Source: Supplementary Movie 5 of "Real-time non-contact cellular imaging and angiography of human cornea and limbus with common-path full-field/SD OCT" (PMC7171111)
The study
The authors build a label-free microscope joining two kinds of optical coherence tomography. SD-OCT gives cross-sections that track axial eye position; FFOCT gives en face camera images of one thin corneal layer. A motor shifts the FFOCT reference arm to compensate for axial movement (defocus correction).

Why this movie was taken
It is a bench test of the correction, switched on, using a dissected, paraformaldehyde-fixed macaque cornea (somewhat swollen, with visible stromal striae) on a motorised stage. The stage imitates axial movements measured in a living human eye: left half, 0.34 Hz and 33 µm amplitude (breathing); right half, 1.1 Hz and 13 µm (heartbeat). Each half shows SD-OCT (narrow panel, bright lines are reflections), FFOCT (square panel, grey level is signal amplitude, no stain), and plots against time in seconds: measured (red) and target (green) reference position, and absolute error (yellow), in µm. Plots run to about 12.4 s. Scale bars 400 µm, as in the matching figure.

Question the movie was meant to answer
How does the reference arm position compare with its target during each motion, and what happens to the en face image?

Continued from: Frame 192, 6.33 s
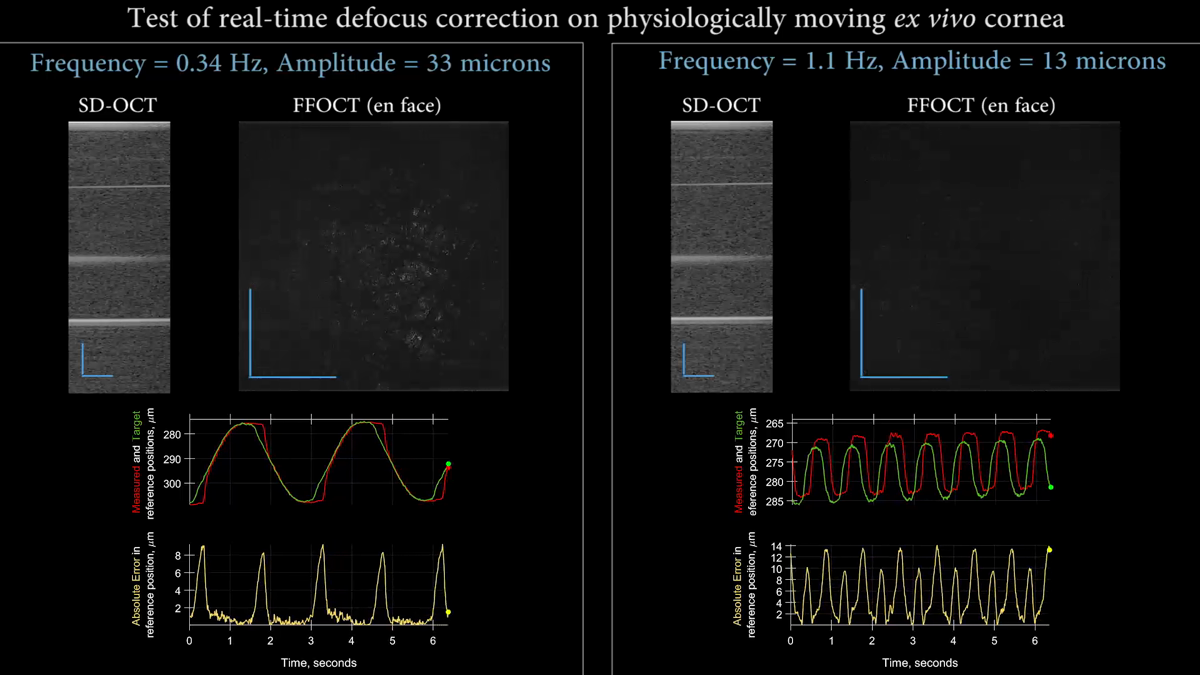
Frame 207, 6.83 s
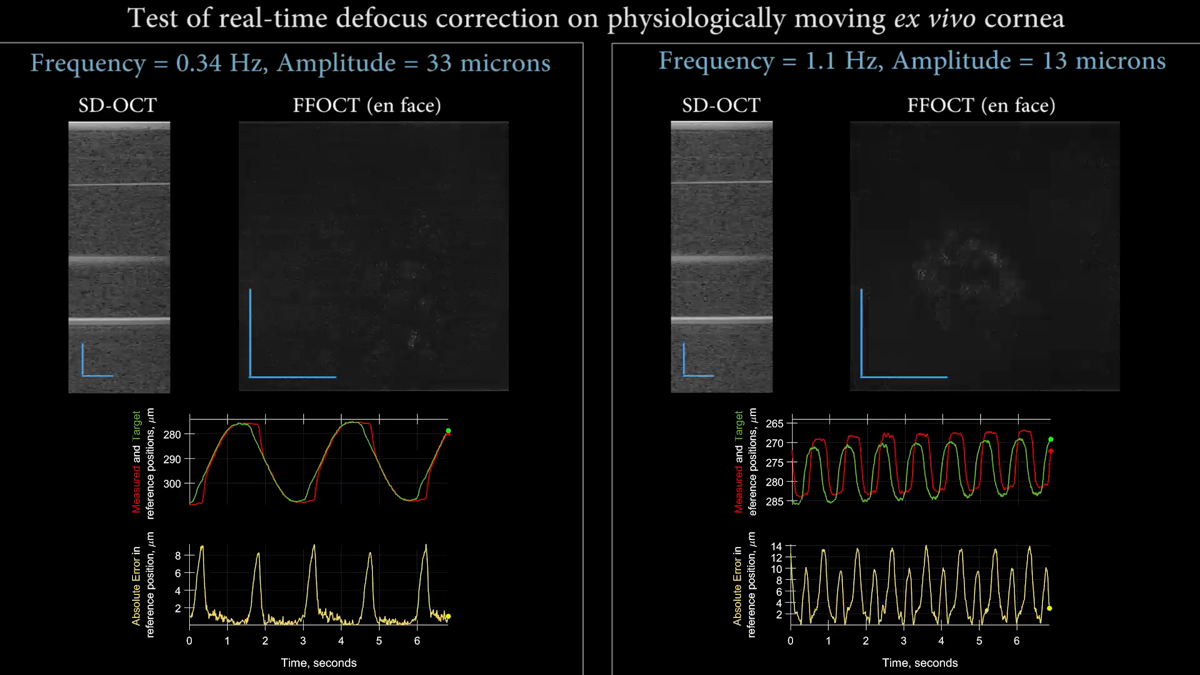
In the heartbeat half, the stage and arm carry the fixed cornea's section from stroma into its probable posterior surface. Lamellar patches and dark striae sharpen from blank and persist as the arm rises to 281 µm and error falls to about 1 µm. The target then reverses and the arm waits near 281 µm; a fine-grained bright patch, about 0.55 mm wide, replaces central stroma as error nears 10 µm. The patch shows few clear vacuoles, so a layer just in front of the vacuolated tissue, perhaps near Descemet's membrane, is plausible. It then gives way to a dim 0.5 mm ring as the arm catches up to about 272 µm, 3 µm behind.

That ring need not mean that posterior tissue lies toward lower positions. The arm had stayed high until about 0.1 s earlier, so an image trailing the plots by that much would still show the deep section, dimmed as the arm began its fast move.

The breathing cornea stays nearly blank, though its arm follows to about 280 µm within roughly 1 µm. Stroma appeared near this position earlier, so good tracking still does not guarantee signal.

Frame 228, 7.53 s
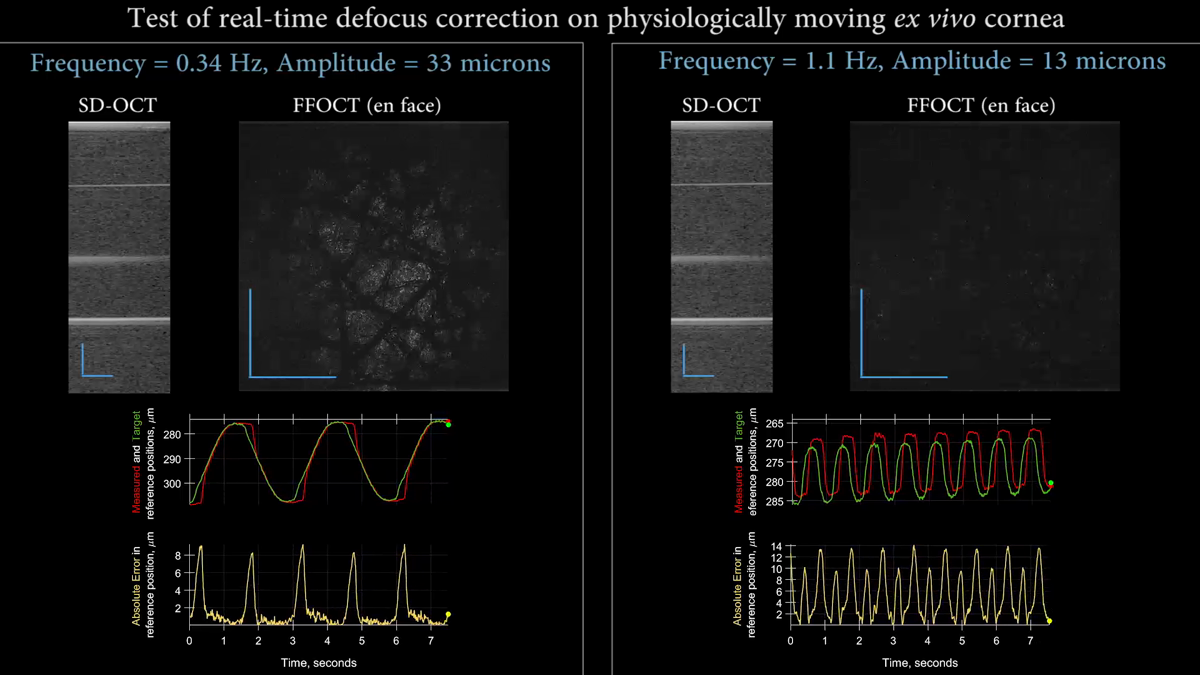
The breathing cornea holds one layer of swollen stroma in the section while the stage slows at its turning point, yet that stroma's signal blinks. The same lamellar patches and striae emerge from near-blank, sharpen, vanish within about 0.1 s and return, with the arm near 275-276 µm and error mostly below 1 µm. Fixed collagen cannot change so fast, and neither depth nor mismatch changes enough, so this strengthens the case for chance phase between subtracted camera frames. Error now rises to about 1 µm as the target reverses.

The heartbeat section returns from probable posterior tissue to stroma. The dim ring gives way to a broader granular patch, then faint speckle, while the arm overshoots and waits near 267 µm. Stroma becomes sharp across the field as the arm starts moving, still about 9 µm behind, then dims near 2 µm. It is almost absent below 1 µm, when the reversing target meets the arm near 281 µm. That match is a crossing, not sustained tracking.

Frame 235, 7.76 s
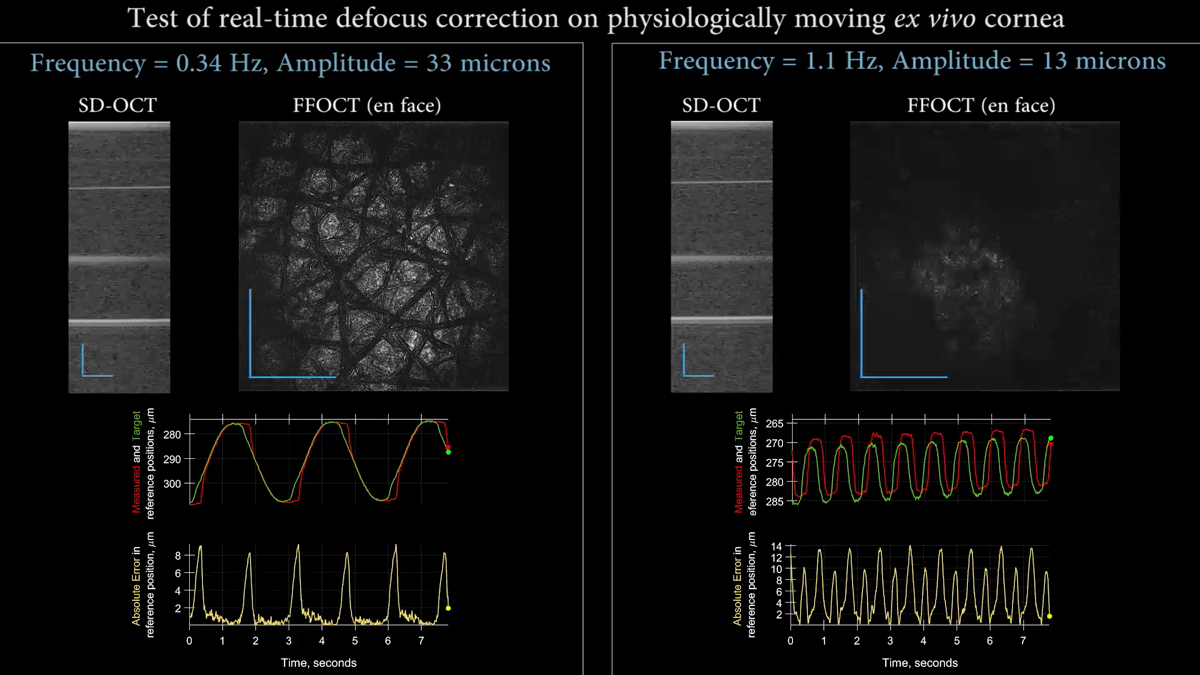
The breathing half's fixed cornea is carried away from its turning point, yet stroma stays in section. The lamellar patches and striae brighten abruptly across the field as the target leaves, stay bright while the waiting arm falls about 8 µm behind, and dim slightly in the next image. That image is then held unchanged while the arm reaches about 285 µm and error drops to 2, so it says nothing about the catch-up. Since collagen stays visible near the error peak, this mismatch remains within the section's usable depth.

The heartbeat cornea repeats its passage from stroma to probable posterior tissue about one cycle later. Nearly blank while error climbs from below 1 to about 9 µm, it then shows a fine-grained patch about 0.55 mm wide, with dark striae around it. As the arm catches up to about 270 µm, only a dim, uneven patch about 0.5 mm wide remains. Its recurrence supports a layer just in front of the vacuoles. The arm waits near 280-281 µm before and as the patch appears, so in this half too posterior tissue belongs to the high end of arm travel, even though the target has already fallen.

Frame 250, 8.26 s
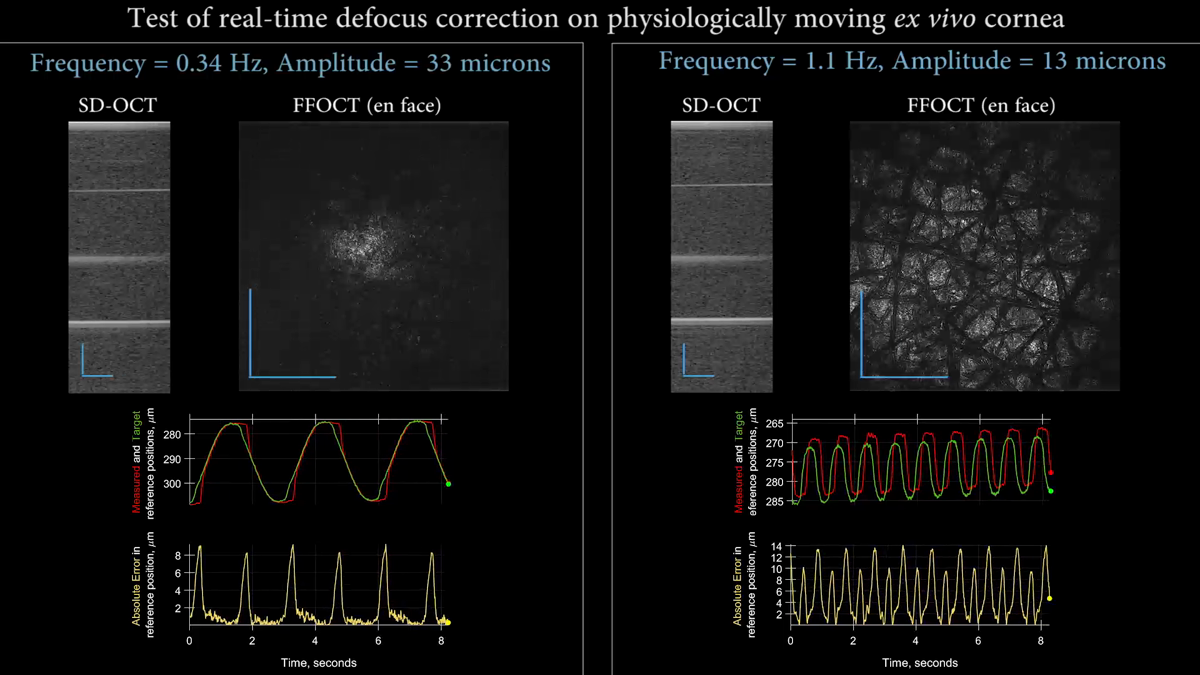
The stage carries the breathing half's fixed cornea from swollen stroma into its probable posterior surface for the third time. Sharp stroma blanks, then returns as a denser mosaic with narrower striae, probably a slightly deeper layer; it then fades, and a fine-grained central patch about 0.45 mm wide appears. Clear vacuoles are absent, supporting a layer just in front of the vacuolated tissue, possibly near Descemet's membrane. The arm moves from about 285 to 300 µm and error falls from 2 to below 0.5 µm, so accurate tracking aligns the optics without holding one tissue layer. The blank again occurs at low error, consistent with chance phase, though depth also changes.

The heartbeat cornea goes the other way. Its central patch spreads into a faint granular area and fades, then lamellae and striae reappear, dim near the 14 µm error peak and sharp as the arm reaches about 278 µm, still 5 µm behind. This repeats the previous cycle's return to stroma, again showing that matching is not required for signal.

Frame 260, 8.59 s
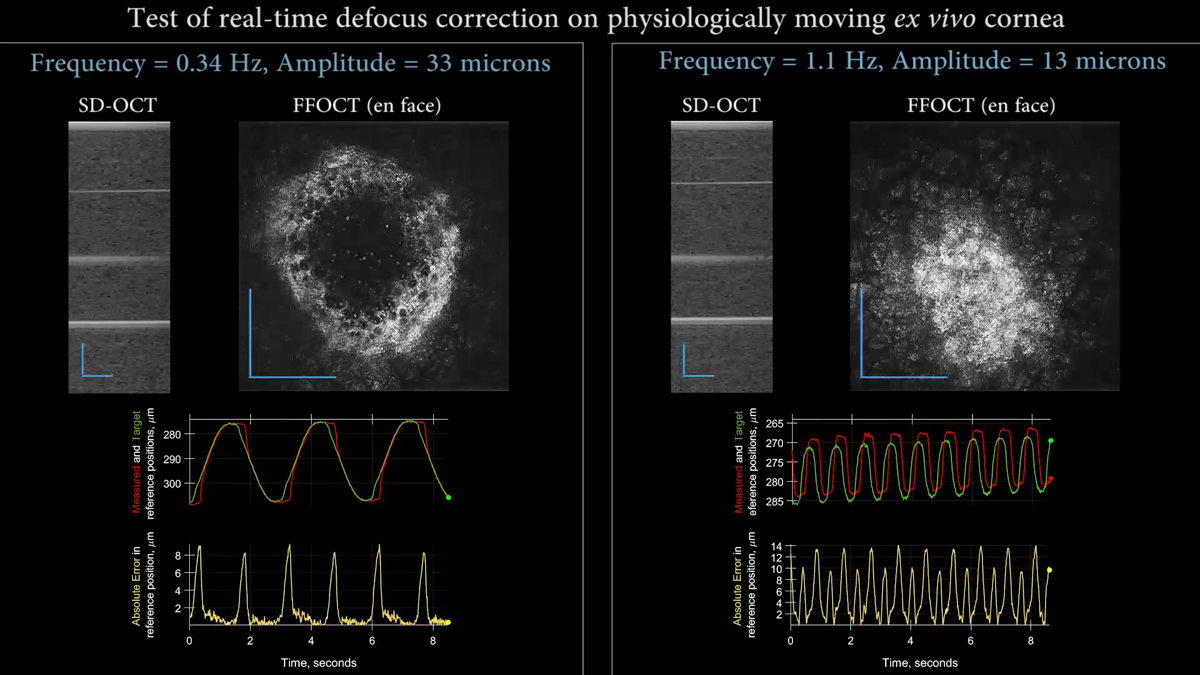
The breathing section travels further back through the fixed cornea's probable posterior surface, exposing its layers as nested zones. The faint patch brightens into a disc about 0.8 mm wide, with vacuoles filling its middle, fine-grained tissue around them and striated stroma outside. The middle then opens into a dark centre and the ring grows to 0.9-1 mm, leaving vacuoles along the inner edge. This order supports fine-grained tissue just in front of the vacuolated layer. The arm follows from about 300 to 305 µm, mostly within 0.5 µm.

The heartbeat stroma dims as the arm catches up to within 1 µm, and nearly vanishes as the target reverses. The fine-grained posterior patch, about 0.55 by 0.8 mm, then returns brightly at almost 10 µm error, with the arm waiting near 279 µm after sitting close to 281. This repeats earlier cycles, so depth change or motion washout probably shapes the regular fading here more than chance phase. The patch now lacks the clear vacuoles of the first few cycles, and the arm's high end has slipped from about 284 to 281 µm, so a slow drift probably keeps the section from reaching quite as far back.

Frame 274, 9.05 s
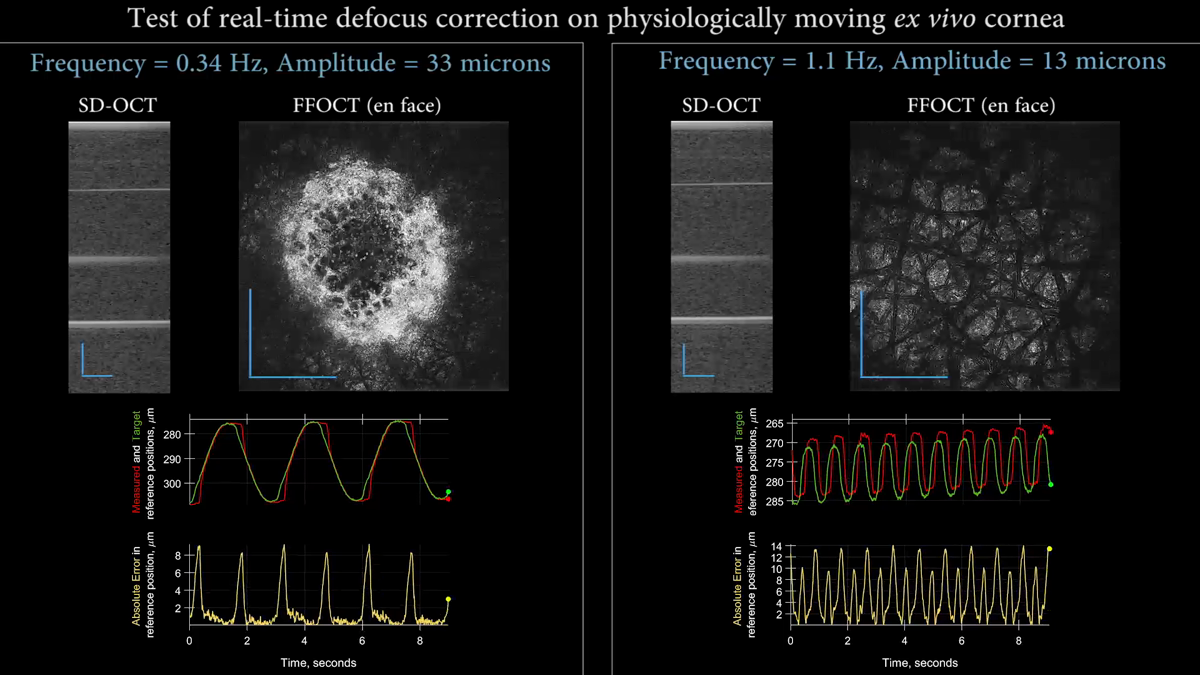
The heartbeat half's flat section leaves the probable posterior surface and returns to stroma. The fine-grained patch narrows as the arm catches up, and a dense mosaic of lamellae with thin striae replaces it while the arm overshoots to about 266 µm. Signal then nearly vanishes as the target swings quickly back to about 278 µm. Stroma reappears sharply at about 13.5 µm error, as the target slows near 281. The fade during rapid travel fits motion washout, although image delay prevents a firm match. The returning lamellar patches are coarser and the striae wider, so this is probably slightly more anterior stroma.

In the breathing half, the vacuolated ring stays bright near 0.95 mm through the turning point, where it dimmed one cycle earlier at similar depth and error. This strengthens chance phase as the cause of that dimming. As the target reverses, the ring contracts to about 0.8 mm and vacuoles enter its centre. The arm has barely left its turning-point position near 307 µm and error is only about 3 µm, so stage travel again brings this tissue in.

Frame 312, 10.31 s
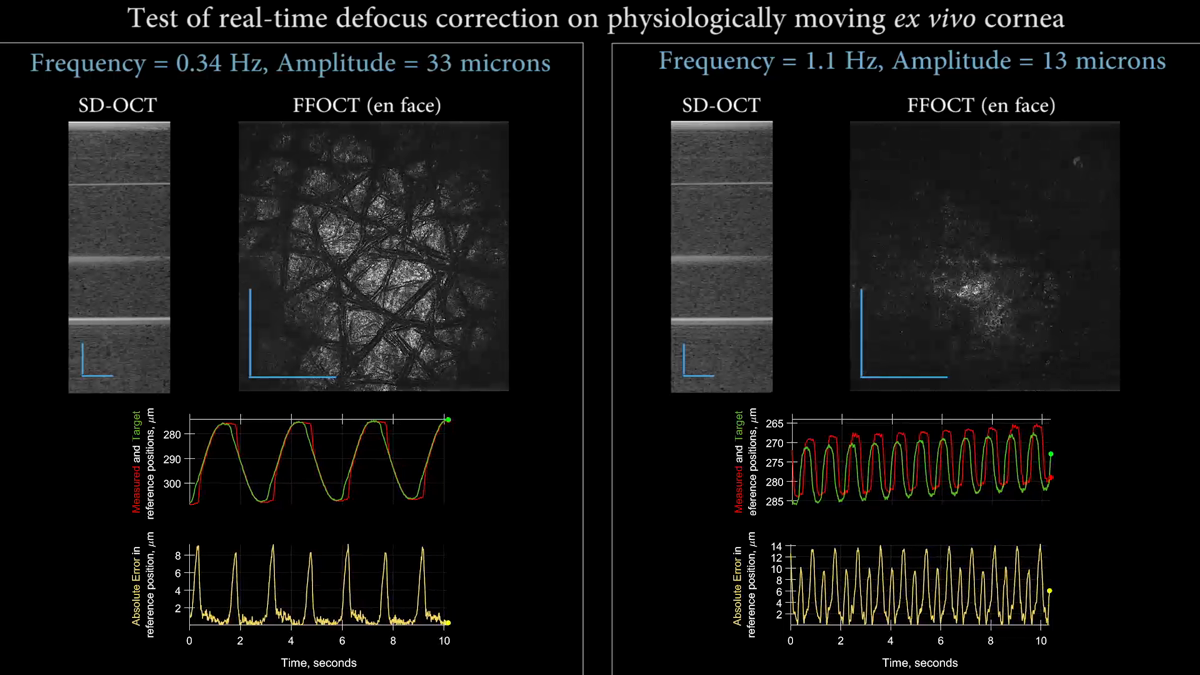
The stage carries the breathing half's fixed cornea from its probable posterior surface back to stroma, where it slows. The ring contracts from about 0.85 to 0.7 mm as vacuoles fill its middle, then fades through dim, fine stroma to near-blank while the arm follows within about 1 µm. The same coarse lamellar patches and wide striae then return and persist near 275 µm, with error below 0.5. Near-blank intervals occurred at similar stages of earlier forward travel, so motion washout or weakly reflecting stroma explains this fading better than chance phase alone.

The heartbeat cornea alternates between stroma and posterior tissue. A fine-grained patch brightens near 9 µm error, gives way to stroma that survives about 12 µm, goes blank as the arm jumps up from 266 to 279 µm, and the next patch is now emerging as a small bright core. Stage and arm have both just moved to the high end, so together they probably took the section back to this layer. Over 10 s, heartbeat positions drift about 3-4 µm lower, and breathing positions about 1.5 µm, perhaps from mount settling or specimen swelling; the arm follows this slow drift despite missing each reversal.

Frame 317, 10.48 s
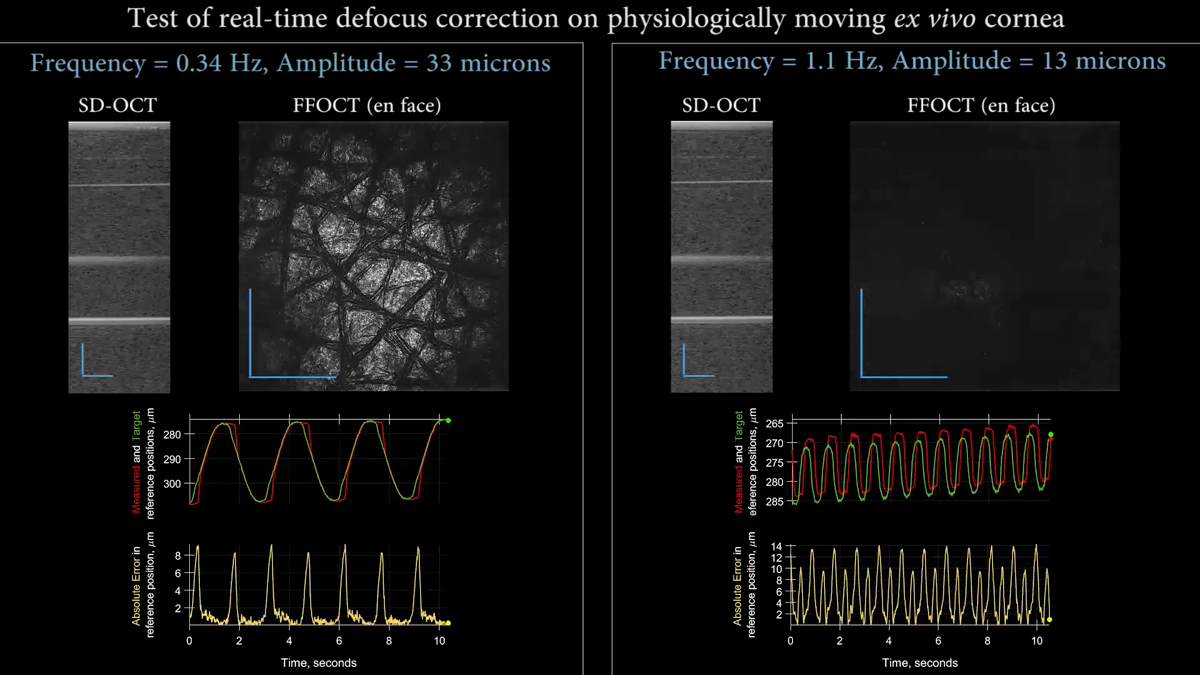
In the heartbeat half, the section passes through the fixed cornea's probable posterior layer and then loses it while the correction catches up. The small core becomes a bright patch of about 0.55 by 0.8 mm, finely granular with small dark rounded spots, with dim striated stroma around it. Error is then about 8 µm, and it peaks near 10 before the arm moves from 279 to 269 µm. By the time error is about 1 µm, only a faint central remnant is left. The target is nearly still during this catch-up, so the arm probably supplies most of the path change. At roughly 100 µm/s, it could wash out interference as well as shift the coherence gate off the layer. The remnant lies where the patch was, which fits dimming, but sparse image updates leave both causes open.

The breathing cornea keeps the same stromal lamellae and striae in view, slightly brighter, near 275 µm with error below 0.5. Slow travel near the turning point lets the arm match its target without disturbing this section.

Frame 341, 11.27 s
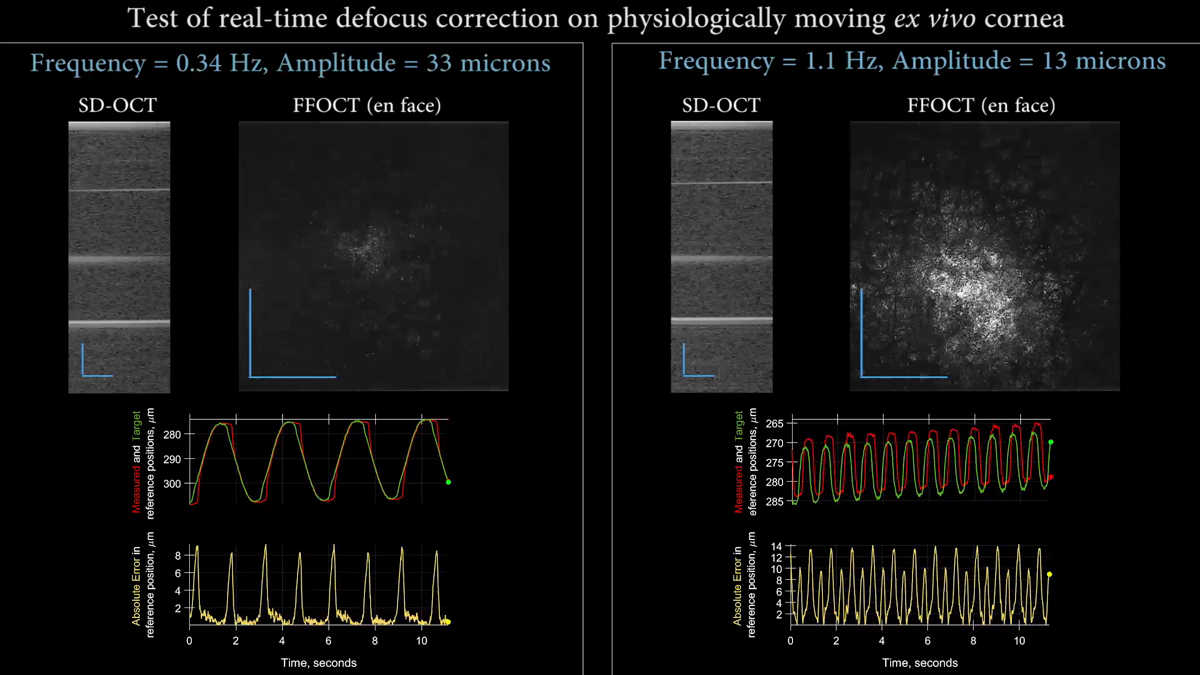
The stage and arm again move the section between stroma and probable posterior tissue in both fixed corneas. In the breathing half, lamellae and striae stay bright until the waiting arm's error nears 8 µm, dim as it peaks at about 8.5, stay dim as the arm catches up, and vanish below 0.5 µm error. A faint patch about 0.25 mm wide then emerges near 299 µm, probably where the section first meets the concave posterior layer.

In the heartbeat half, a dense mosaic with thin striae gives way to coarser lamellae, probably more anterior stroma, while the arm waits at its low end. They stay sharp while error reaches 13.5 µm. This weakens my earlier link between fading and fast target travel. Stroma nearly vanishes around the arm's jump from about 268 to 279 µm, supporting washout by arm motion, though depth also changes. A fine-grained patch about 0.55 mm wide then appears and is in view at 9 µm error, again with the arm waiting near 279-280 µm. Bright tissue did survive some earlier arm travel, so this is a tendency, not a rule.

